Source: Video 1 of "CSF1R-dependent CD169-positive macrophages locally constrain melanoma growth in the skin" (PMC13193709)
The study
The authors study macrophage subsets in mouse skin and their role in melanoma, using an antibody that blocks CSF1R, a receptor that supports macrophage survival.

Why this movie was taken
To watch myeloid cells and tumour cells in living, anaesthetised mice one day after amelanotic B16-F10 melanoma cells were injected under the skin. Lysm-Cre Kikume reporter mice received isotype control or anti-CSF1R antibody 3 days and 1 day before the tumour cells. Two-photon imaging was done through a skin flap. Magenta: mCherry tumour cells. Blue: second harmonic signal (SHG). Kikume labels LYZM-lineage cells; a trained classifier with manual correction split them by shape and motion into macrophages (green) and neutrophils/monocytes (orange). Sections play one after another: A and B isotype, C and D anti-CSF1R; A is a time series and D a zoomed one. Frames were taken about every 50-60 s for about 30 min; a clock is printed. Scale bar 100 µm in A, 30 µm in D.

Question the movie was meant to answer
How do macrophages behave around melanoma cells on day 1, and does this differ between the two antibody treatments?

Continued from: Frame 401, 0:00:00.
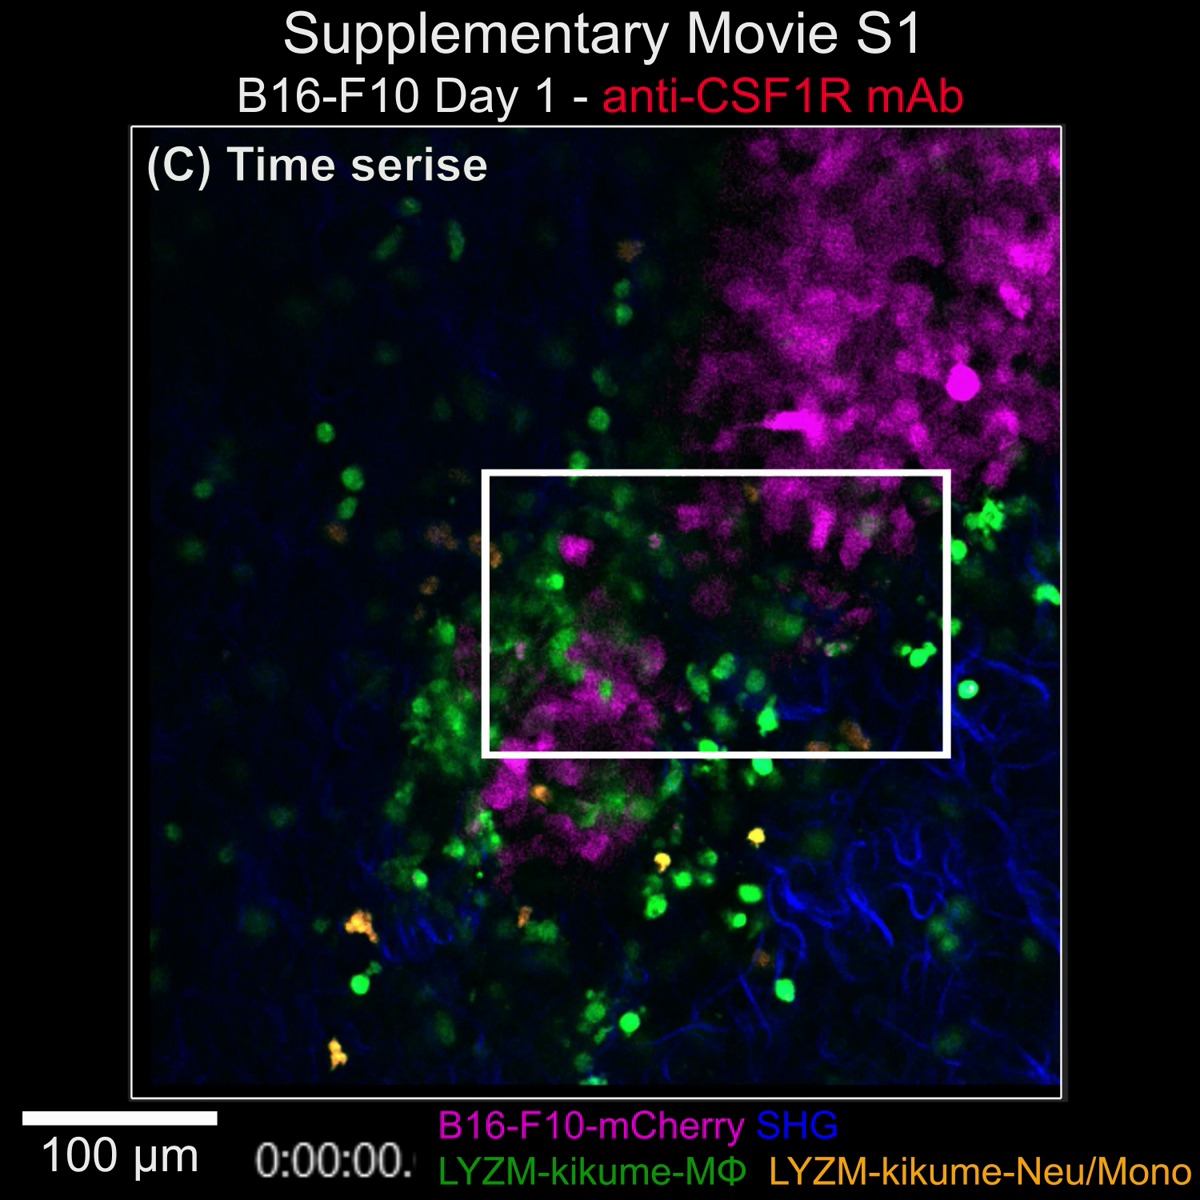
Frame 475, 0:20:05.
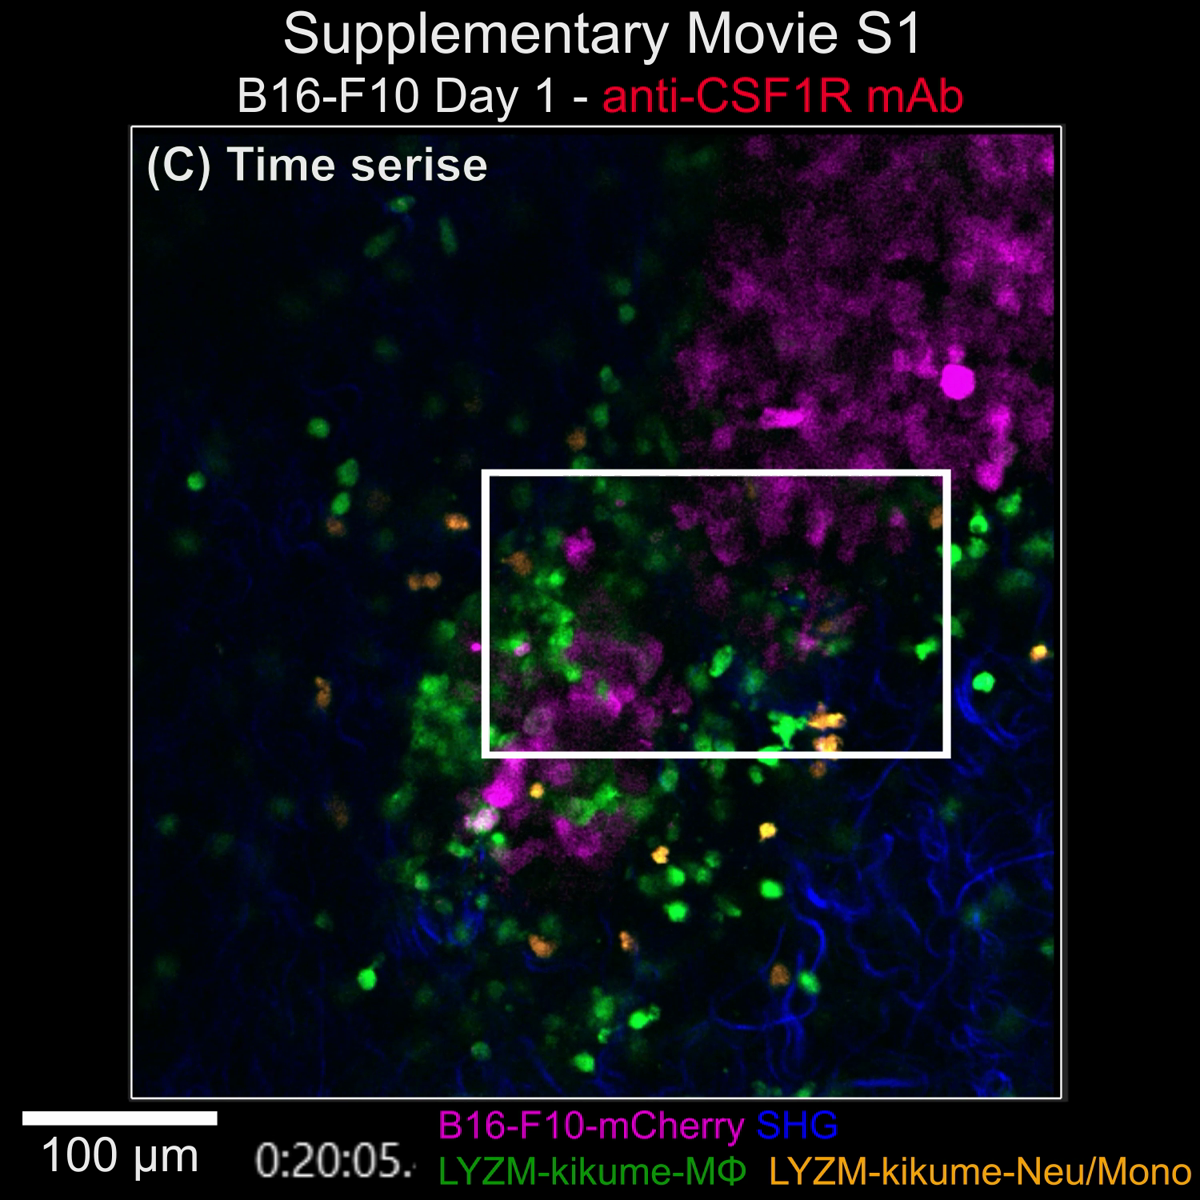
The clearest movement under CSF1R blockade is the slow crawl of one neutrophil/monocyte toward the large melanoma mass. It appears among the collagen-side macrophages by about 2 minutes, then advances steadily, roughly 15 µm by 20:05, while neighbouring macrophages and tumour cells shift only a few micrometres. One track cannot establish attraction.

Another neutrophil/monocyte appears over the detached tumour cells at about 10 minutes and dims after 18. It is probably not a new arrival: a dim macrophage-classed patch fills the same place just before, and again at 11 minutes when the neutrophil/monocyte label drops out for one time point. One Kikume cell that the classifier labels both ways would explain this, although focus may also contribute.

At the large mass's fringe, the pale Kikume–mCherry overlap brightens early, weakens by 10 minutes and is then lost without a visible change in its tumour cells. This fits a Kikume cell passing through the focal plane better than lasting uptake. Macrophages still crowd the smaller patch and leave the mass's interior largely empty.

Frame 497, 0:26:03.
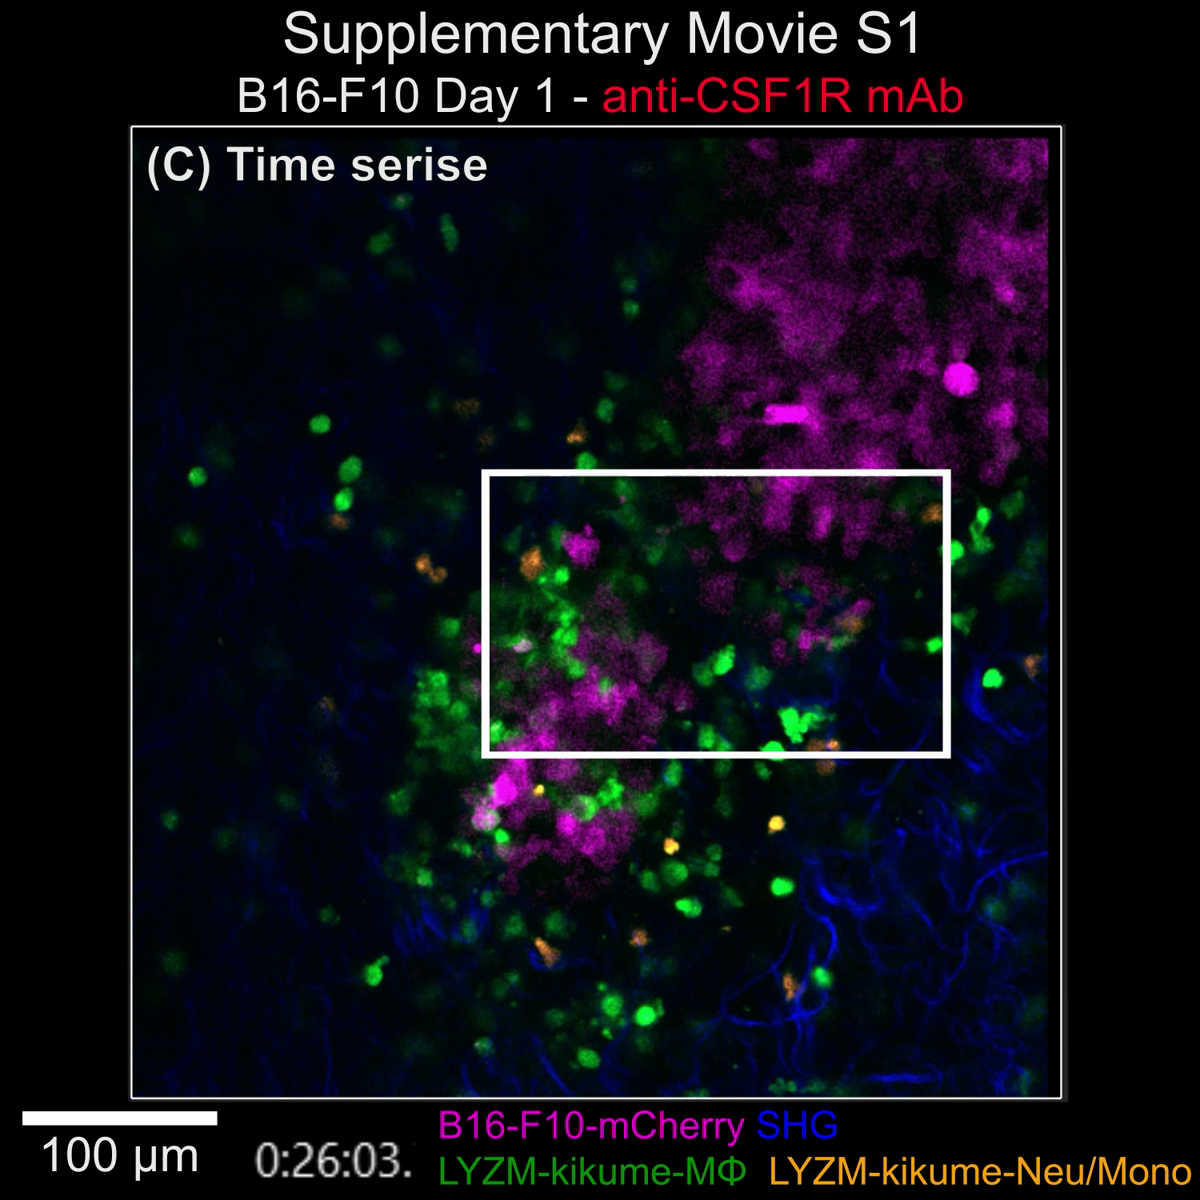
The neutrophil/monocyte over the detached tumour cells now crawls under CSF1R blockade. Between 20:05 and 26:03 it moves roughly 12 µm across them, away from the smaller patch and beyond the drift of the tissue. It loses its label at about 23 minutes and regains it by 24:09 farther along the same path, so this is one moving cell, not repeated arrivals.

The spiky macrophage's growth beside the smaller tumour patch looks at least partly like a change of label. Its upper neutrophil/monocyte neighbour shrinks by 24:09 and is lost by 24:58, as macrophage-classed signal appears in the same place. At 26:03 that addition is a dimmer lobe beside the bright body. A real protrusion may contribute, but I would no longer use the whole 8 µm widening as evidence of motility.

The cell that crawled toward the large melanoma mass now stays near its edge, displaced about 5 µm at most relative to drifting neighbours, so entry is not shown. Macrophages still crowd the smaller patch, and few reach the large mass's interior, even as they reshape outside it.

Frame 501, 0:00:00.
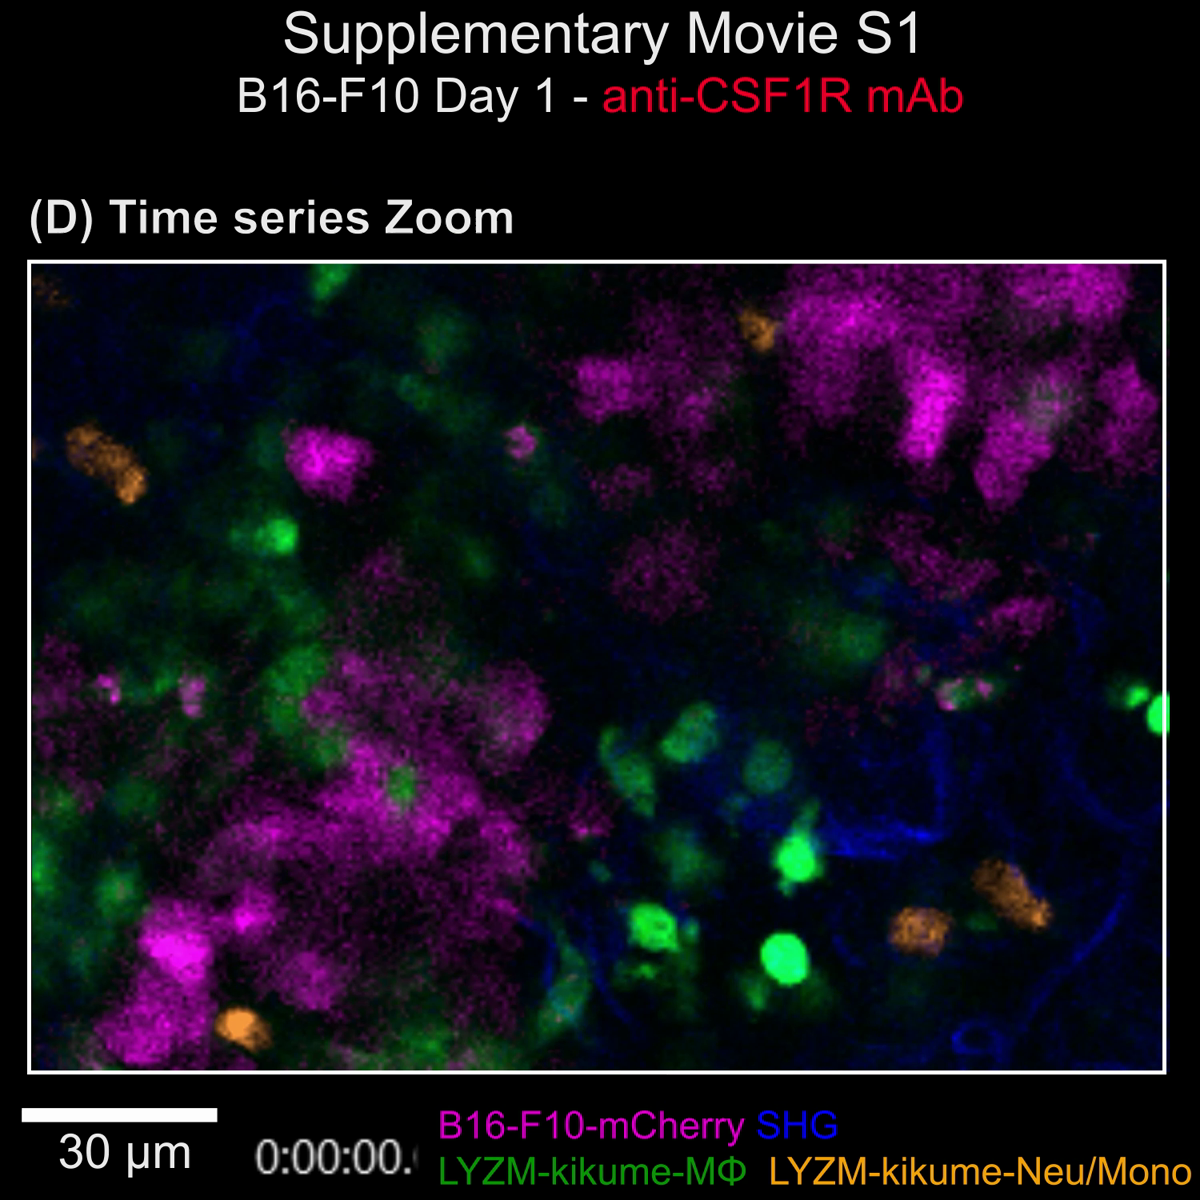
After CSF1R blockade, the macrophages near the melanoma front are mostly compact, and many lie beside tumour cells or in the collagen-rich gap rather than wrapped around them. The clock restarts, so this is the same tissue enlarged, and no cell has yet been followed at this scale.

The strongest uptake candidate is a small Kikume cell beside the dim detached tumour cells: mCherry spots at its ends resolve the pale signals I noted earlier. Ingested fragments would fit, as would adhering debris or depth overlap. Another Kikume spot over the smaller patch may be only part of a macrophage.

The spiky macrophage tapers toward tissue near a collagen fibre and is clearly separated from two neutrophils/monocytes, confirming distinct neighbours before its later widening.

No interaction is labelled here, unlike the isotype zoom, but that does not establish loss. Sizes need care, because this scale bar and the boxed view's disagree.

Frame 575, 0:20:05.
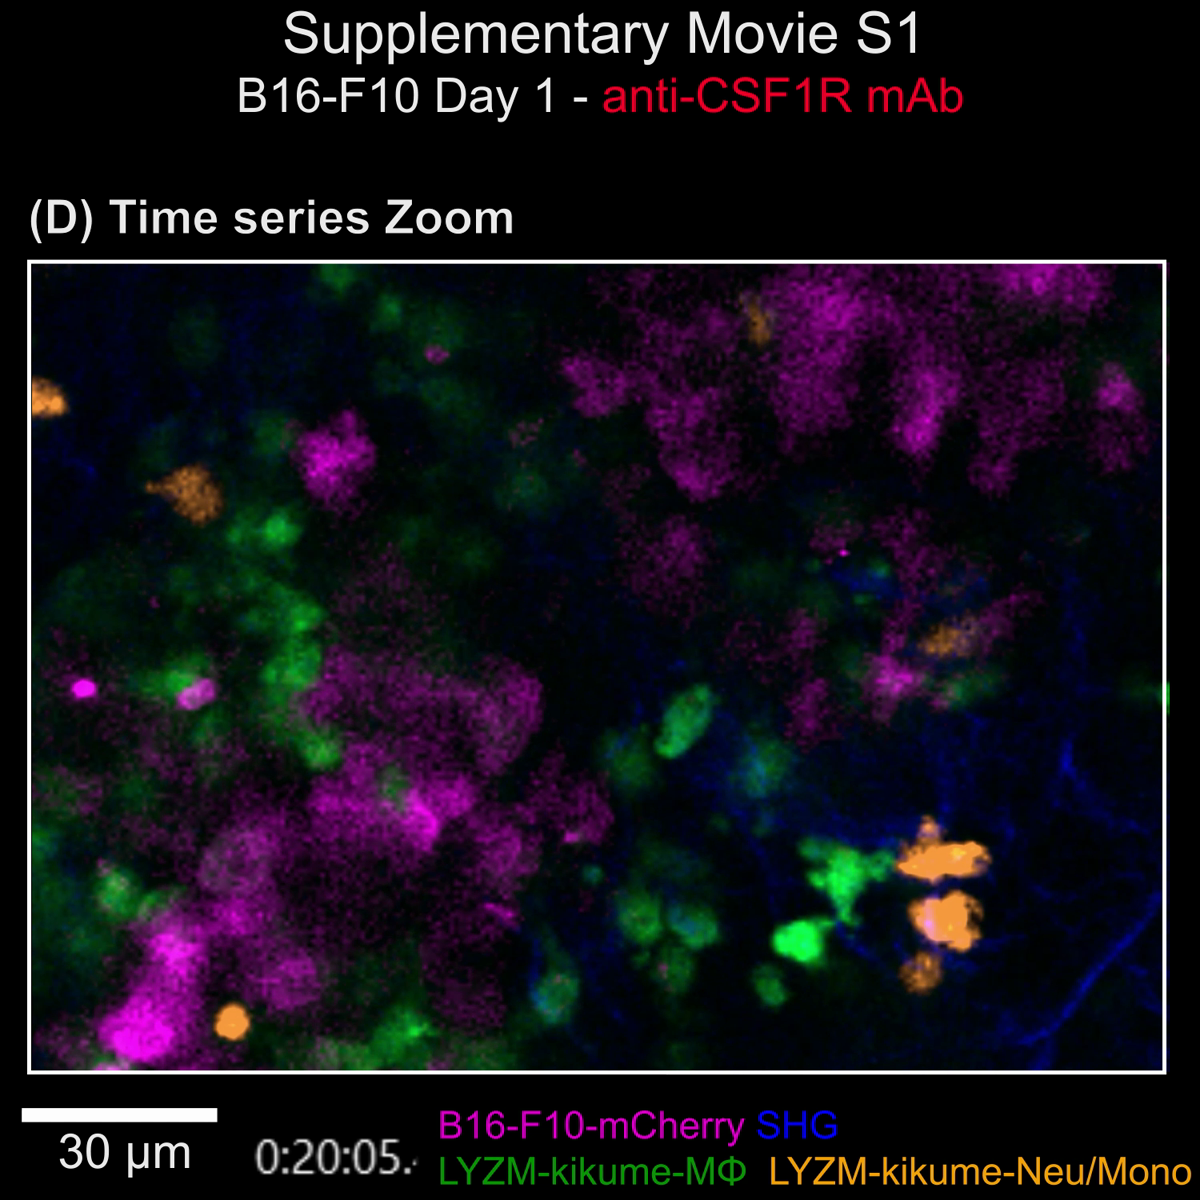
After CSF1R blockade, a macrophage reshapes beside a growing neutrophil/monocyte cluster. The spiky macrophage is compact until about 10 minutes, then sends out several processes, one meeting a cluster cell by 20:05. Its bright signal and that of its neighbours stay distinct here, so this earlier remodelling is not easily explained by the label change I suspected after 24 minutes; actin-driven protrusion is likely. The cluster goes from two dim cells to four bodies at 12–13 minutes: the lower cell becomes two-lobed by about 9 minutes and then reads as two, and a dim one shows beneath. Several then become larger and brighter. Separation of cells already there explains part of this increase, so recruitment is not established. A pale mCherry overlap on one might be tumour debris.

Across the field, an elongated neutrophil/monocyte body resolves into two cells by 3 minutes. They crawl steadily apart, one advancing about 10 µm by the wider view's scale toward an isolated, nearly stationary tumour cell.

The small uptake candidate keeps its mCherry spots in place through 13 minutes, favouring attached or ingested material over chance overlap, then blurs as focus shifts.

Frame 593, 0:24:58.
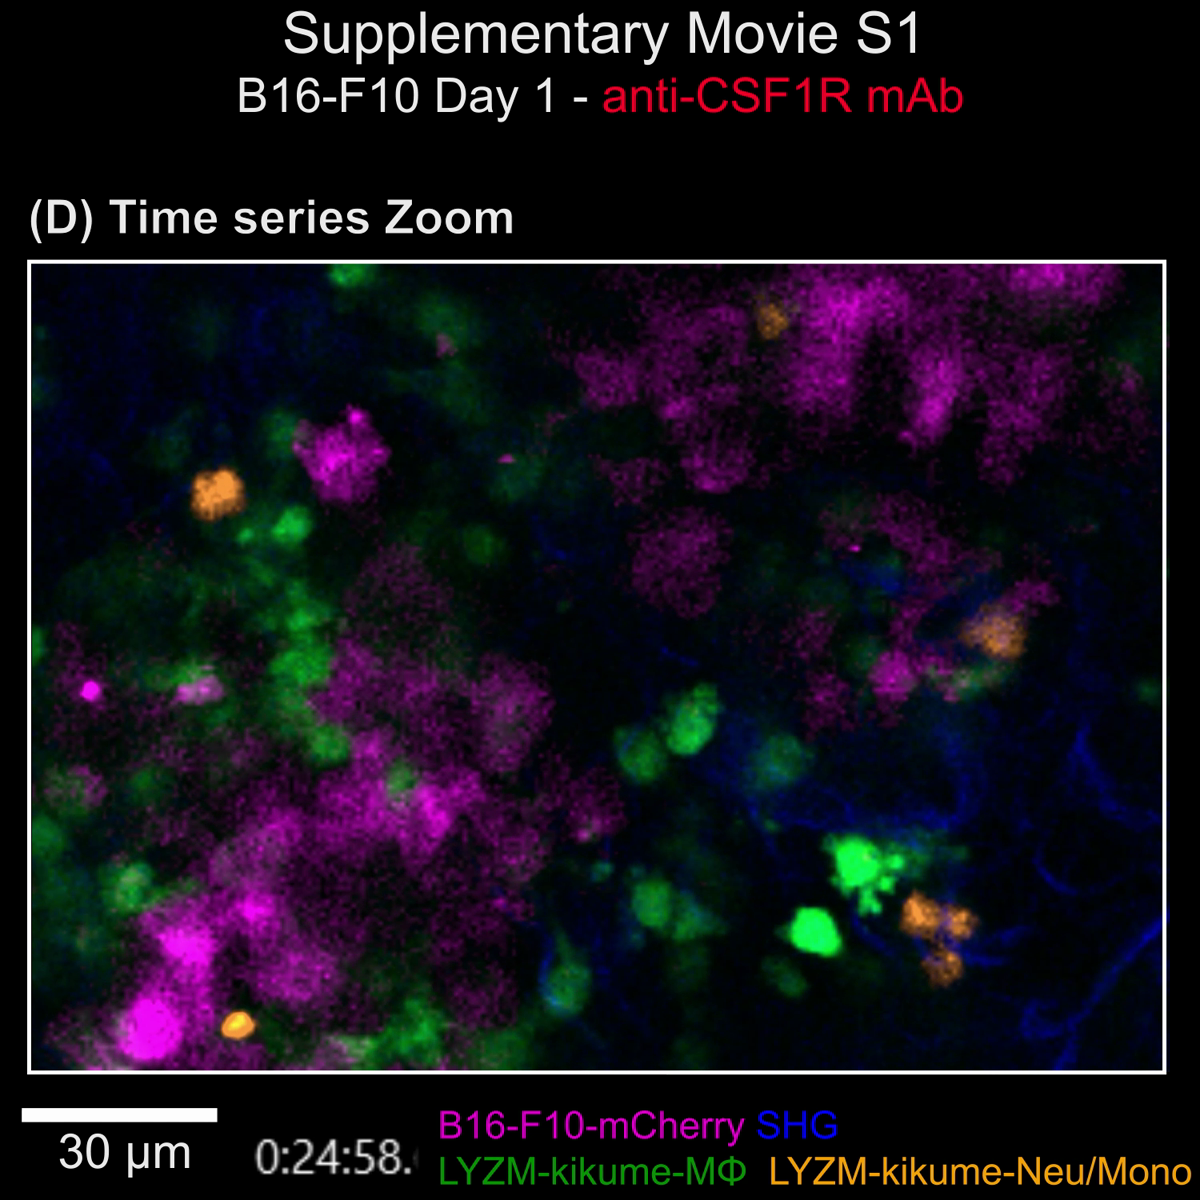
The spiky macrophage retracts and re-extends its processes while largely staying put under CSF1R blockade. The arm that reached the neutrophil/monocyte cluster shortens until the cell is compact at 22:32, then several fine processes project downward by 24:09, probably renewed actin-driven protrusion. Meanwhile the cluster's upper cell reshapes and abuts the macrophage at 23:20, then shrinks and is lost by 24:58. A dim macrophage-classed patch takes its place, supporting relabelling of a fading cell over macrophage spreading or engulfment. The cell below also dims and becomes lobed, so defocus may contribute.

Of the two neutrophils/monocytes that crawled apart, one exits the view. The other draws in its pointed tail and rounds up but keeps approaching the isolated tumour cell, its front advancing about 5 µm beyond drift by the wider view's scale. It is still roughly 13 µm short, so no contact is shown. That tumour cell has become dimmer and ragged, with a small bright mCherry bleb at its edge, which could be damage or a change in depth. A third neutrophil/monocyte crawls across the detached tumour cells.

The small uptake candidate regains pale mCherry overlap, supporting persistent attached or ingested material, though engulfment is still unseen.

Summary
In the isotype mouse, LysM-lineage macrophages sit among rounded melanoma cells and work mainly through local contact and shape change. From B 0:00 to 26:12, one keeps a rim around dim mCherry cargo and others border a tumour cell that stays intact. Two macrophages move: the "Nibbling" cell slides about 10 µm around its tumour cell between 6:00 and 11:11, and a second cargo-bearing macrophage carries an mCherry body about 15 µm between 17:11 and 25:07. An elongated macrophage retracts between about 23:12 and 25:07, probably by actomyosin contraction. One neutrophil/monocyte crawls 10–15 µm by 17:28.

After CSF1R blockade, macrophages remain, crowding a smaller tumour patch but rarely occupying the large mass's interior (C 0:00–26:03). The spiky macrophage extends processes by D 20:05, retracts them by 22:32 and extends new ones by 24:09. Neutrophils/monocytes crawl, one about 15 µm toward the mass by C 20:05 and another about 12 µm from C 20:05 to 26:03. Depth changes and label changes account for several apparent arrivals and uptake-like overlaps.

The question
Partly answered. In isotype tissue, macrophages hold sustained contact with melanoma cells while reshaping (B 0:00–26:12). Two probably contain engulfed tumour material, but uptake itself was never seen, and the "Nibbling" overlap rises and falls with collagen focus in every cycle after 10 minutes, so it does not show bites.

After blockade, macrophages are compact and more peripheral to the large mass, and no clear hugging was resolved. Contact with the smaller patch and protrusive activity persist, and there is one uptake candidate: an mCherry body pressed against a Kikume cell from C 11:11 that forms one round profile with it by 22–23 minutes. The difference is therefore suggestive: one field per treatment, with unequal tumour layout, depth and image clarity, cannot establish depletion or lost function.

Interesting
First, the "Phagocytosis" cargo shows no clear shrinkage over 26 minutes, and the second macrophage crawls while carrying its own. Digestion may be slow, or mCherry, which can keep fluorescing in lysosomes [PMC3931630], may outlast the cell. I am moderately sure of the enclosure, not of the cargo's state. Volumetric imaging with a pH-sensitive tumour reporter and a death marker would test this.

Second, the "Hugging" macrophages keep contact for 26 minutes without visible harm to the tumour cell. They could restrain it, support it or await an uptake signal. The contact is fairly certain, its function unknown. Tracking hugged and unhugged cells for hours, with and without CD47 blockade, could separate these.

Third, after blockade, neutrophils/monocytes form a growing cluster beside the spiky macrophage (D 8:11–20:05) as others crawl separately. Macrophage-derived cues or compensation for macrophage loss could explain this. I have low confidence, because some of the increase is cells separating, and focus and classification change. Ly6G and CCR2 reporters, with cell tracking across replicate mice, would test it.

